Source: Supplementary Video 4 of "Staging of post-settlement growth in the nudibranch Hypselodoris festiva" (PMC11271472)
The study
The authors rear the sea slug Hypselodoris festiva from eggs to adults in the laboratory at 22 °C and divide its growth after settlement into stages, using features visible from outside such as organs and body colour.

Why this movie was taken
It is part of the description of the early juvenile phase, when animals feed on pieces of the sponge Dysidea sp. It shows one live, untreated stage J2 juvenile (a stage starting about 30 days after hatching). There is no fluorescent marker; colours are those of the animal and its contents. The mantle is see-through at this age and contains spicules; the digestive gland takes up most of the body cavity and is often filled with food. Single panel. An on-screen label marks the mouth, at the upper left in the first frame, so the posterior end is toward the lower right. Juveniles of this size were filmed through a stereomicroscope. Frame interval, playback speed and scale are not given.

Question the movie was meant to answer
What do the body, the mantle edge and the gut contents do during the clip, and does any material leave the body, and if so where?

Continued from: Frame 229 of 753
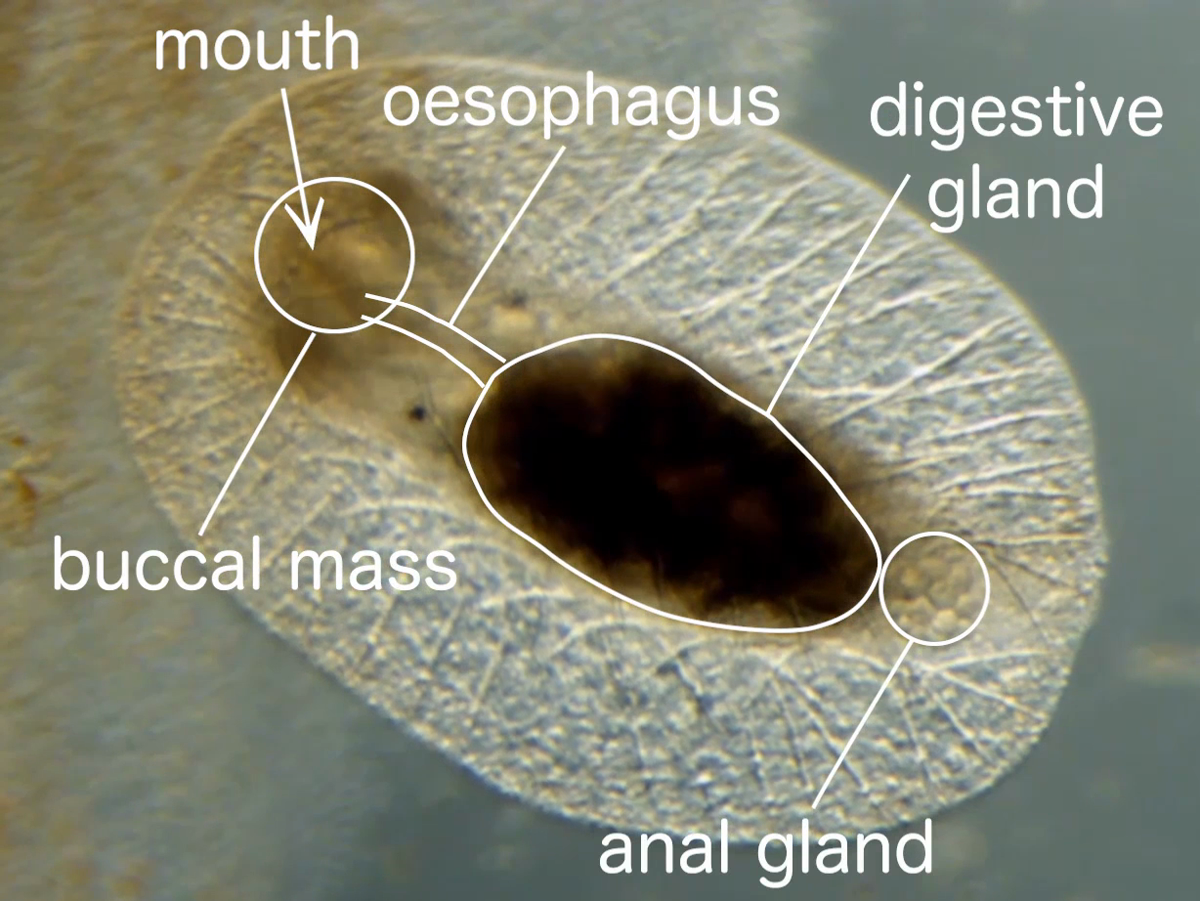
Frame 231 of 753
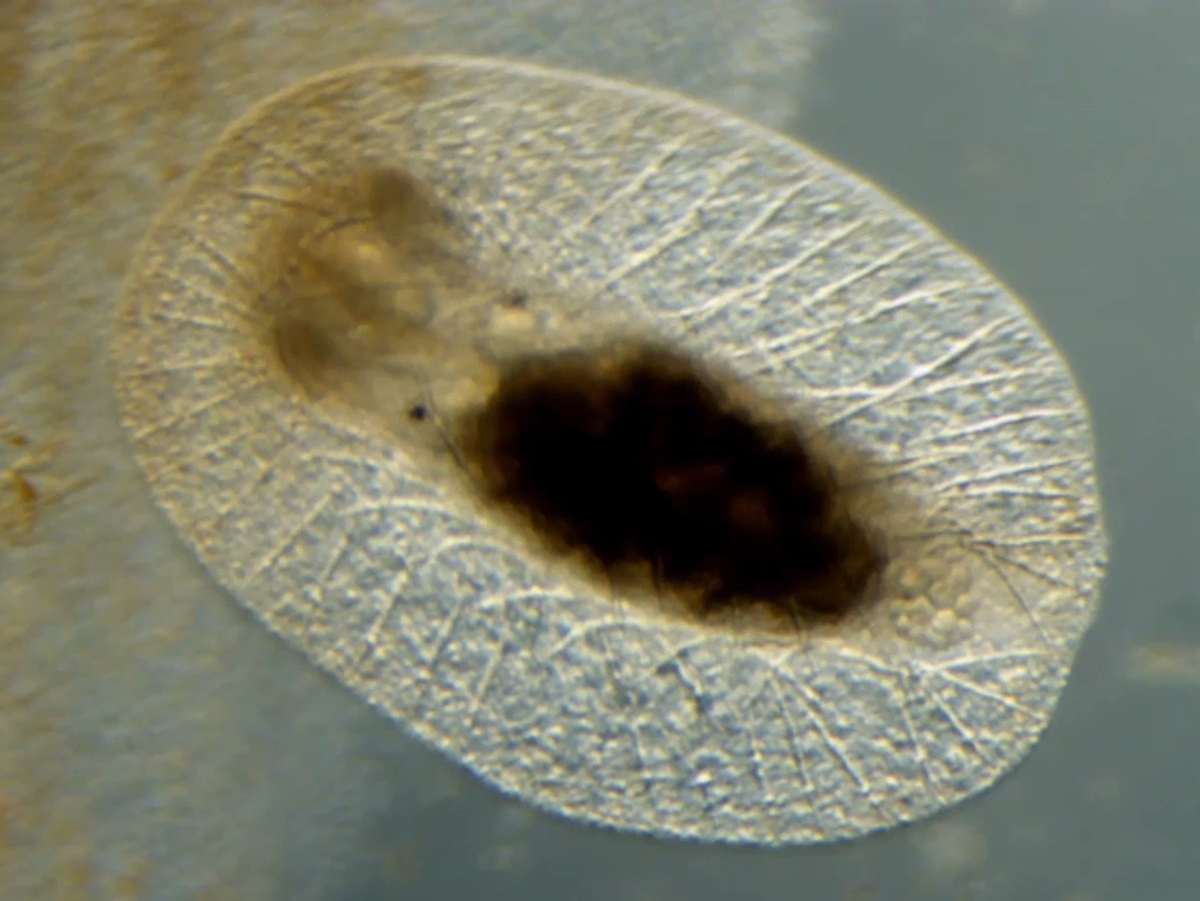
The juvenile makes no clear movement across these two frames: the mantle margin, spicule rays, eyespots and gland core keep their positions, and nothing leaves the body. The reddish streak in the digestive gland also persists, but this interval is too brief to separate a squeeze of the gland from a slight tilt of the body.

With the authors' labels gone, the anatomy is clearer. The digestive gland has an irregular, lobed, brownish rim around its opaque core, as expected of an organ whose small pockets hold food against absorptive cells. The oesophagus cannot be made out as a separate tube in the pale tissue between the buccal mass and the gland, so a small or pale swallow could pass unnoticed. The anal gland is a compact group of rounded, translucent units, unlike the dense gut contents in front of it. They may be secretory cells or follicles, but their function is not shown here.

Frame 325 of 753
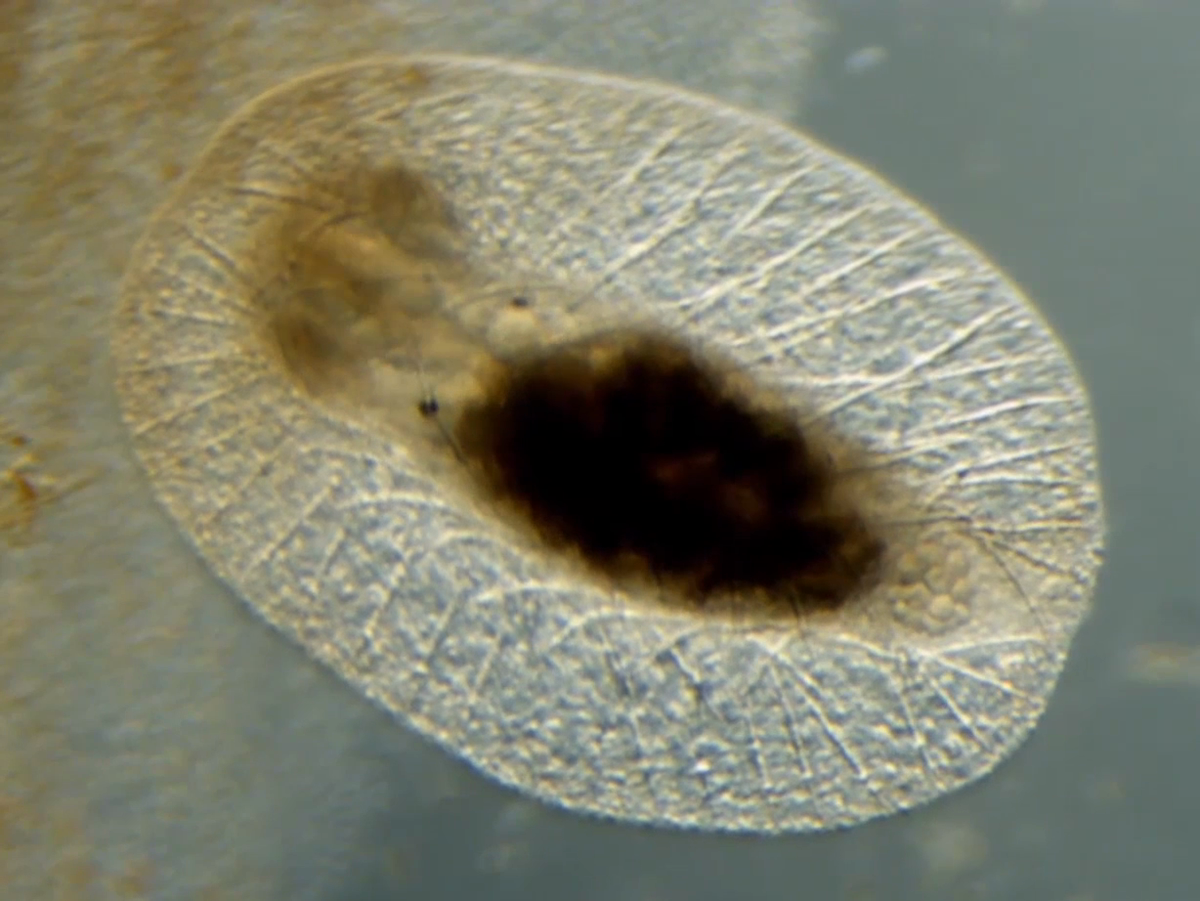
The juvenile's new behaviour in this interval is a small shift of the body away from the sponge after about frame 305. Everything before that replays frames 87 to 177 without labels, so it adds a clearer view but no further cycle. In the new part, the eyespots and rear mantle margin move slightly rearward, first in a quick step and then more slowly. One eyespot changes appearance as the head shifts, so a little tilt accompanies the move.

The replay, now unobscured, shows that the fading and return of the reddish streak in the digestive gland happens while the front rim changes the opposite way. In the new footage, the streak continues to brighten and widen. This favours a slow squeeze that shifts contents between lobes, probably mixing food, but tilt remains possible because the body is moving at the same time.

The buccal mass is also clearer without labels: diffuse dark material gathers into a compact, rounded patch near the mouth, then spreads and breaks up once the new footage starts, as the body shifts. Muscles may be releasing or repositioning the radula. No bolus enters the oesophagus.

The gland and anal gland shift slightly with the body. No material is seen leaving; a small particle drifting off the flank first appears already separate from the mantle.

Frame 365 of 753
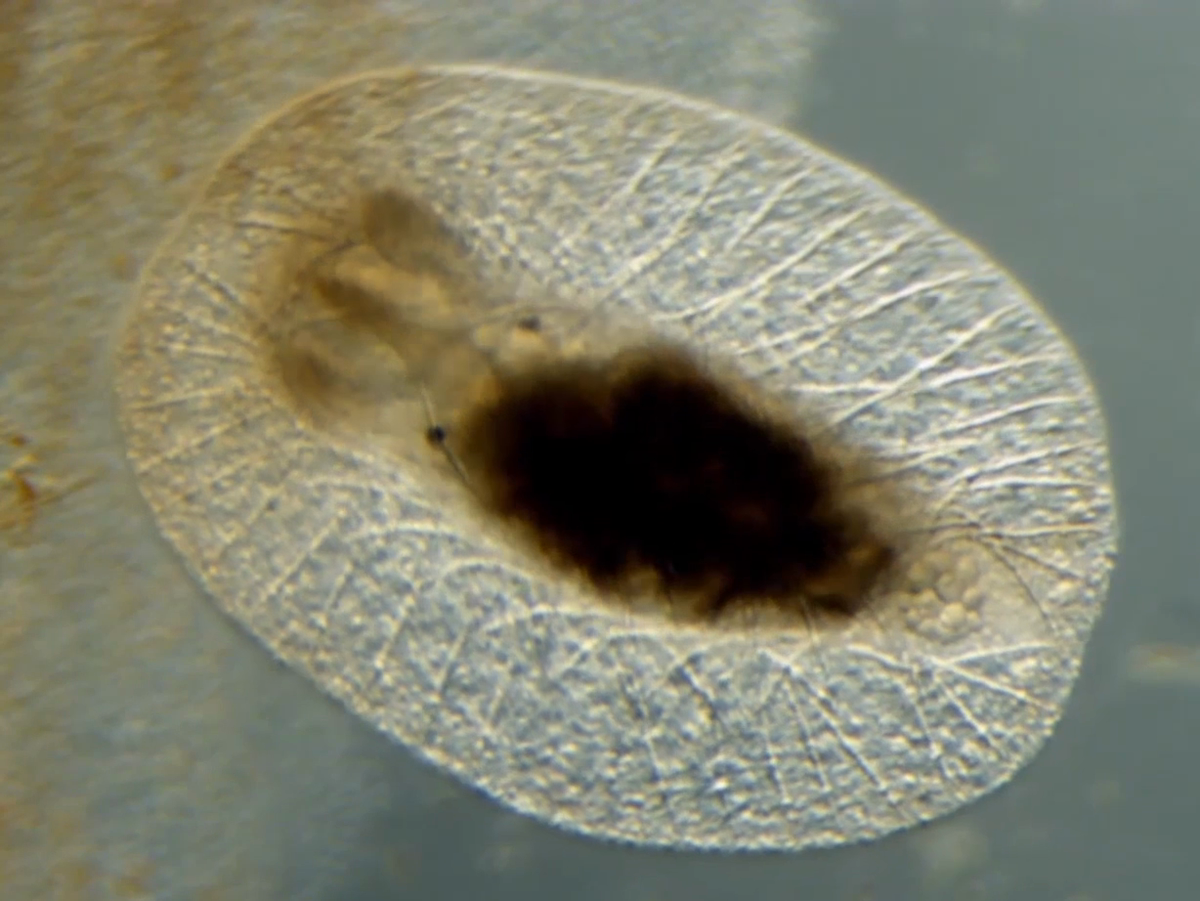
The juvenile draws its body back from the sponge, slowly at first and then faster near the end of the interval. Eyespots, digestive gland, anal gland and rear mantle margin all shift rearward and toward the same flank, so the viscera move with the skirt. The eyespots move farthest, about two to three per cent of the body length. Body-wall or foot muscles probably pull the body as a unit; the move is too short to call crawling.

The gland's front changes before the largest shift. The rim beside the oesophagus pales and indents into a notch between two dense lobes, while the reddish streak in the core fades out. As in the earlier fading near frame 109, front and core change in opposite directions, which fits a squeeze that moves contents between lobes, though tilt could still contribute as the body shifts.

In the buccal mass, an elongated dark band sharpens beside a pale bar, probably the radular apparatus being repositioned. No bolus follows into the oesophagus, and nothing leaves near the anal gland or elsewhere.

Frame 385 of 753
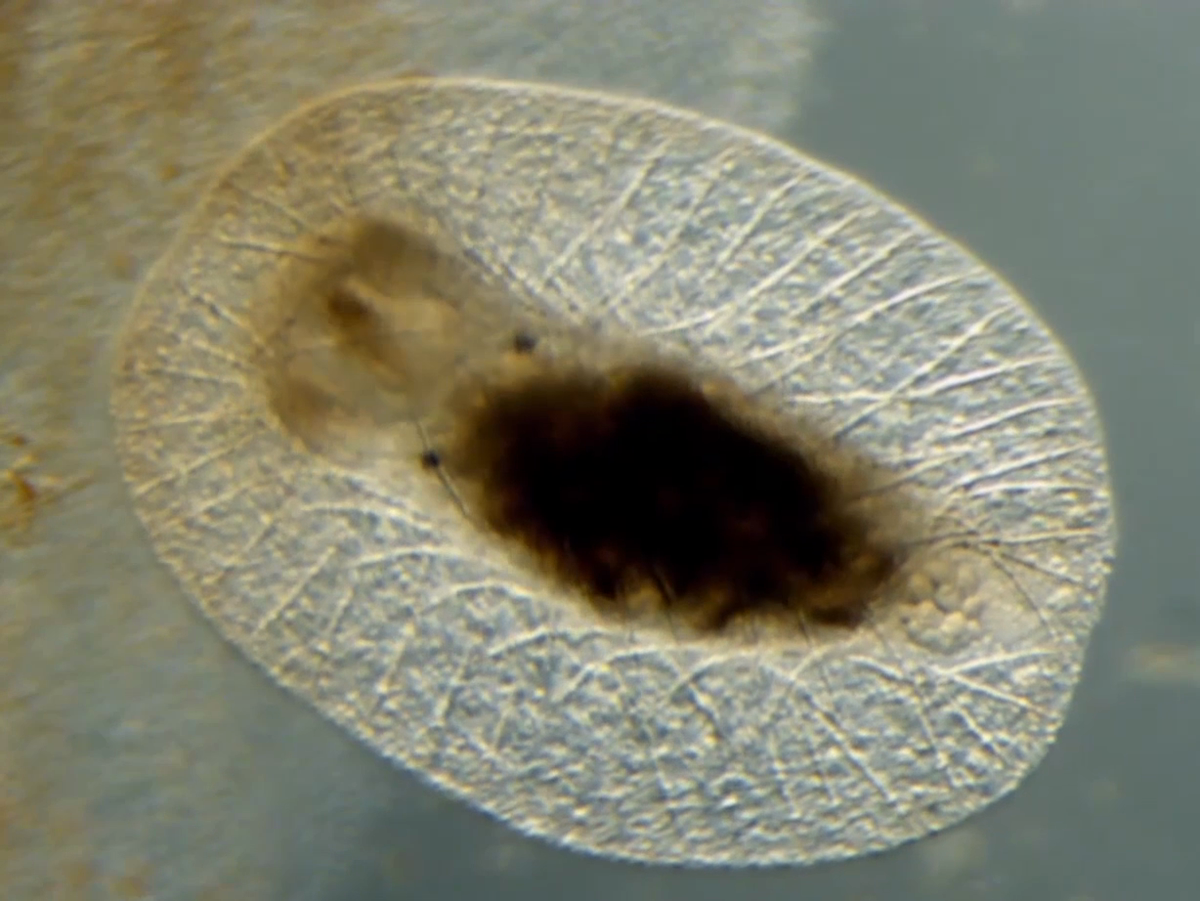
The juvenile swings the front of its body toward the same flank, continuing the earlier shift but without further clear retreat from the sponge. The eyespots move farthest, the mantle edges less and the anal gland least, fastest at first and then slowing. This gradient suggests body-wall muscles bending or pivoting the head end about the rear rather than crawling.

The digestive gland's front lobe relaxes or refills: the notch beside the oesophagus closes, and a brown, semi-translucent rim spreads forward over the pale rounded tissue between the eyespots. Contents are probably flowing back into the lobe after the earlier squeeze, although the pivot could also carry the gland over that tissue. The reddish streak does not clearly return as this rim fills, so front and core are less tightly coupled than I suggested.

In the buccal mass, the elongated band shortens into a compact dark patch and the pale bar broadens, consistent with another radular movement. No bolus is visible in the oesophagus, and nothing leaves the body.

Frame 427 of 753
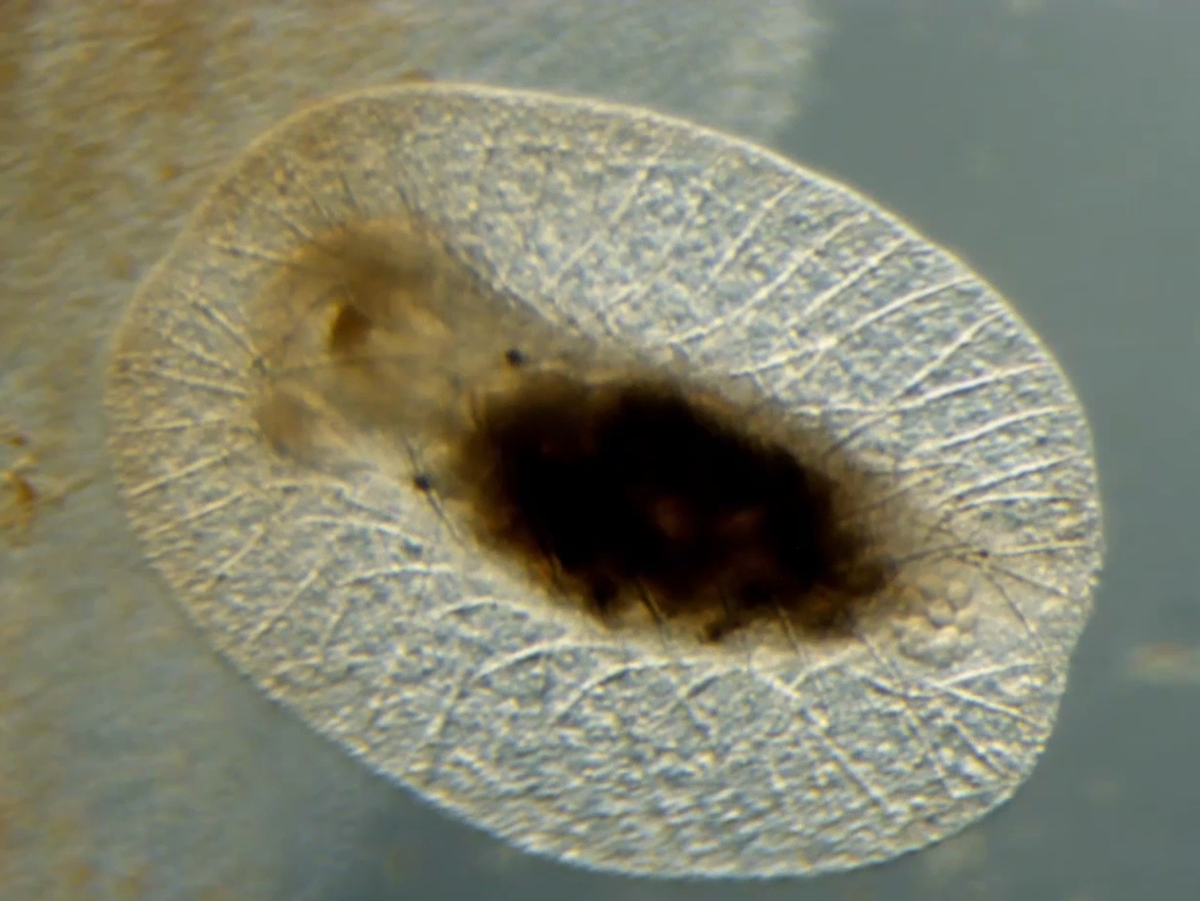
The digestive gland is thinning at its core again. The reddish streak returns gradually and widens into separate translucent patches, while the front lobe stays broadly filled. My last note saw no clear return as that lobe refilled; here it follows with a delay, so contents may shift between lobes in sequence rather than as a simple exchange. Tilt still competes, because the anal gland bodies blur as the body keeps easing slowly toward the same flank.

The rear mantle margin draws inward and forms a shallow indentation beside the anal gland, while the opposite part of the skirt spreads slightly outward. Local mantle muscles are probably pulling this stretch in, although bending of the body could also fold it. This lies near the probable outlet, but no material is seen there.

In the buccal mass, the pale bar breaks up and the dark patch sharpens into a wedge, probably part of the radular apparatus or a held fragment. No bolus enters the oesophagus, and nothing leaves the body.

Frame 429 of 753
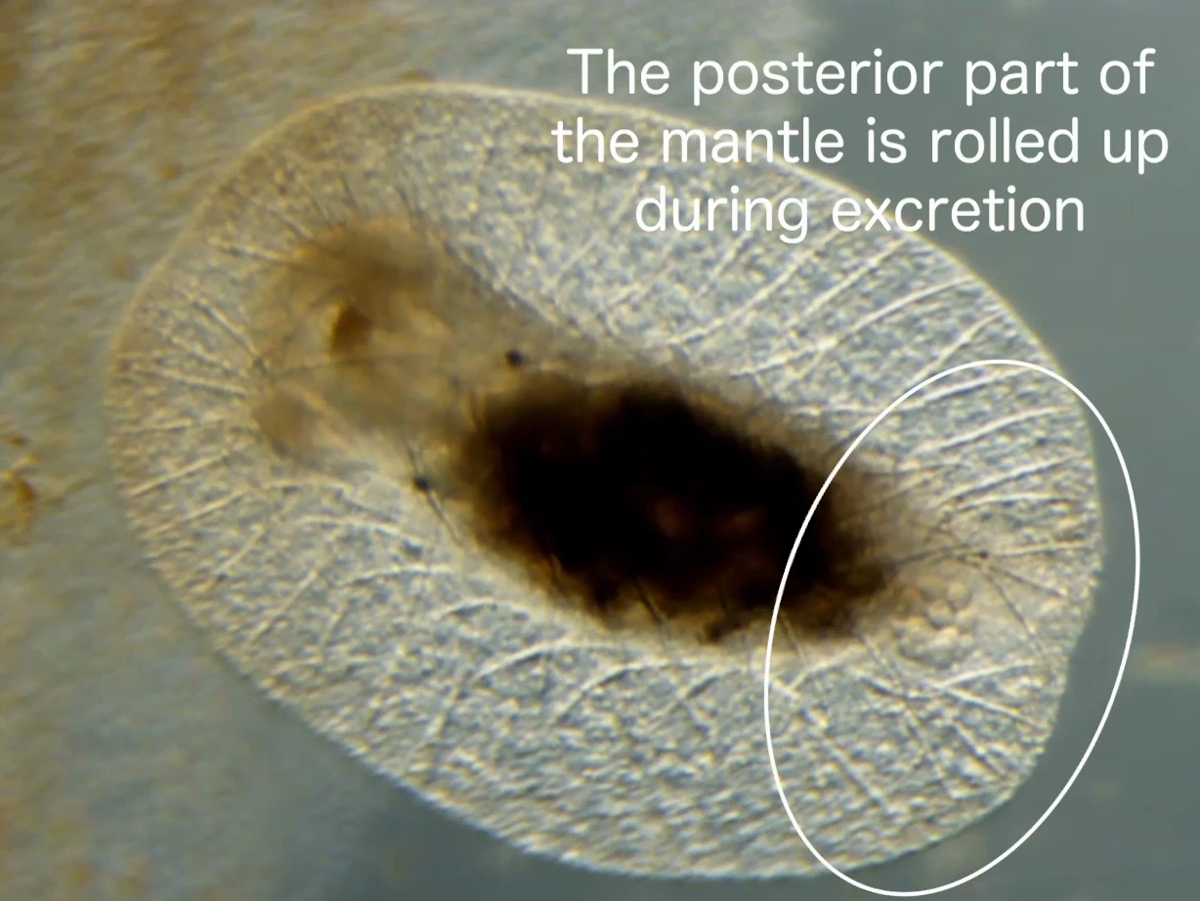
The juvenile makes no clear new movement across these two frames: the indented rear margin beside the anal gland, the translucent patches in the digestive gland and the wedge in the buccal mass all hold, and nothing leaves the body.

The authors now mark the rear of the mantle and state that it rolls up during excretion. This gives the indentation in my last note a likely function and favours local mantle muscle over passive folding by the bending body. Muscle in the skirt probably curls the edge away from the outlet, so that waste can clear the body instead of being trapped beneath it. That would make most sense if the anus still opens under the mantle at this age, as reported in young juveniles of some other dorids, whereas adults open on the back. The opening itself cannot be seen, and excretion is so far the authors' statement; material emerging beside the anal gland would confirm it.

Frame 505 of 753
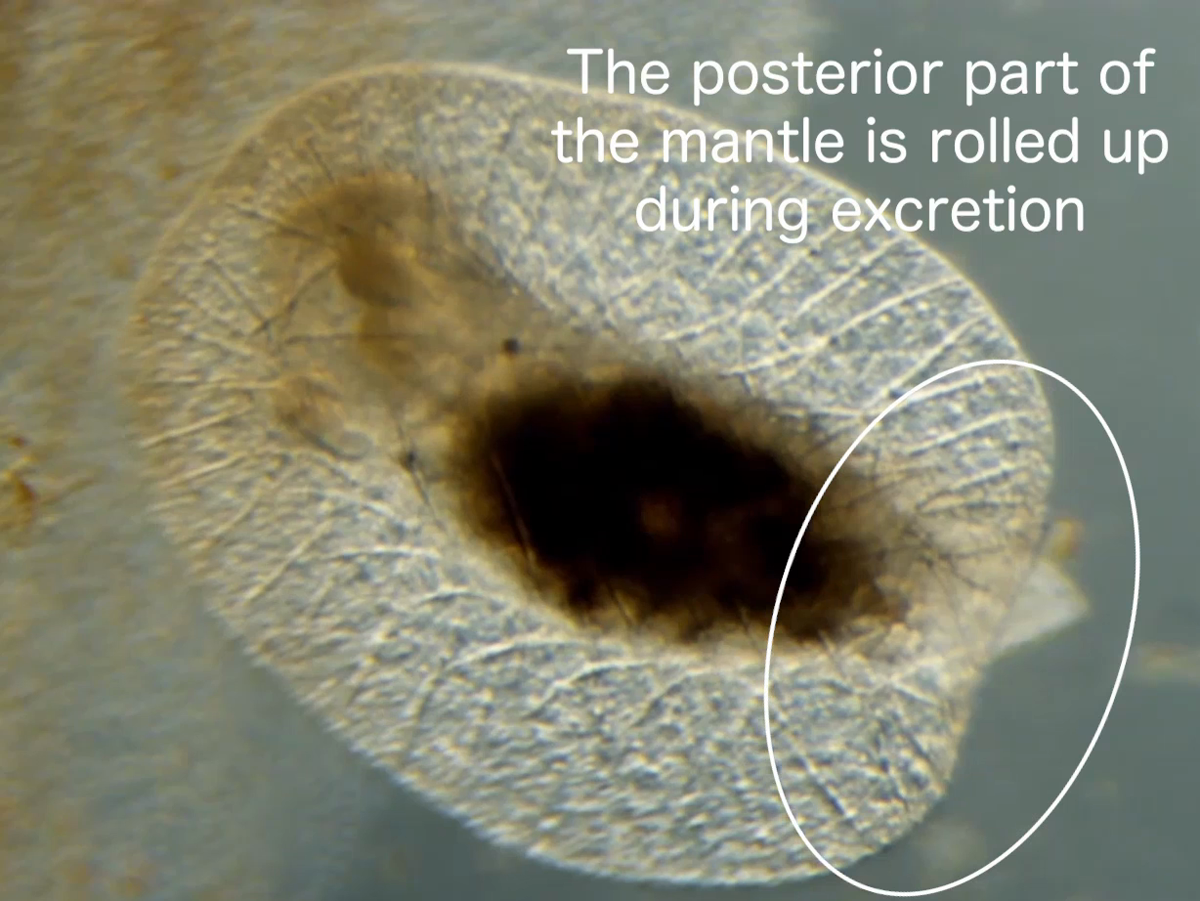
The juvenile rolls up the rear of its mantle, slowly at first and then quickly around frames 480–492, deepening the earlier indentation beside the anal gland. This supports active mantle folding. A pale, pointed flap is exposed beyond the edge, probably the tail of the foot; its tip stays nearly still while the mantle draws inward, so the skirt is uncovering it. A small brown piece beside the foot is uncovered in the same way. It first shows as a sliver at the retreating edge and then stays in one place, so it was already lying there and was not expelled. From about frame 451, the head also swings forward and back toward the side it had left, so body-wall muscle acts along with the mantle.

The gut may be delivering waste at the same time. An orange-brown spot becomes distinct between the digestive gland and anal gland before the fastest roll, then fades as a smaller reddish-brown patch appears a little further rearward. This could be residue passing along the last part of the gut, though the fold also changes how this region is seen.

Tan tissue spreads from the buccal mass toward the oesophagus, but no discrete bolus enters the tube. The gland's reddish patches shrink toward one spot.

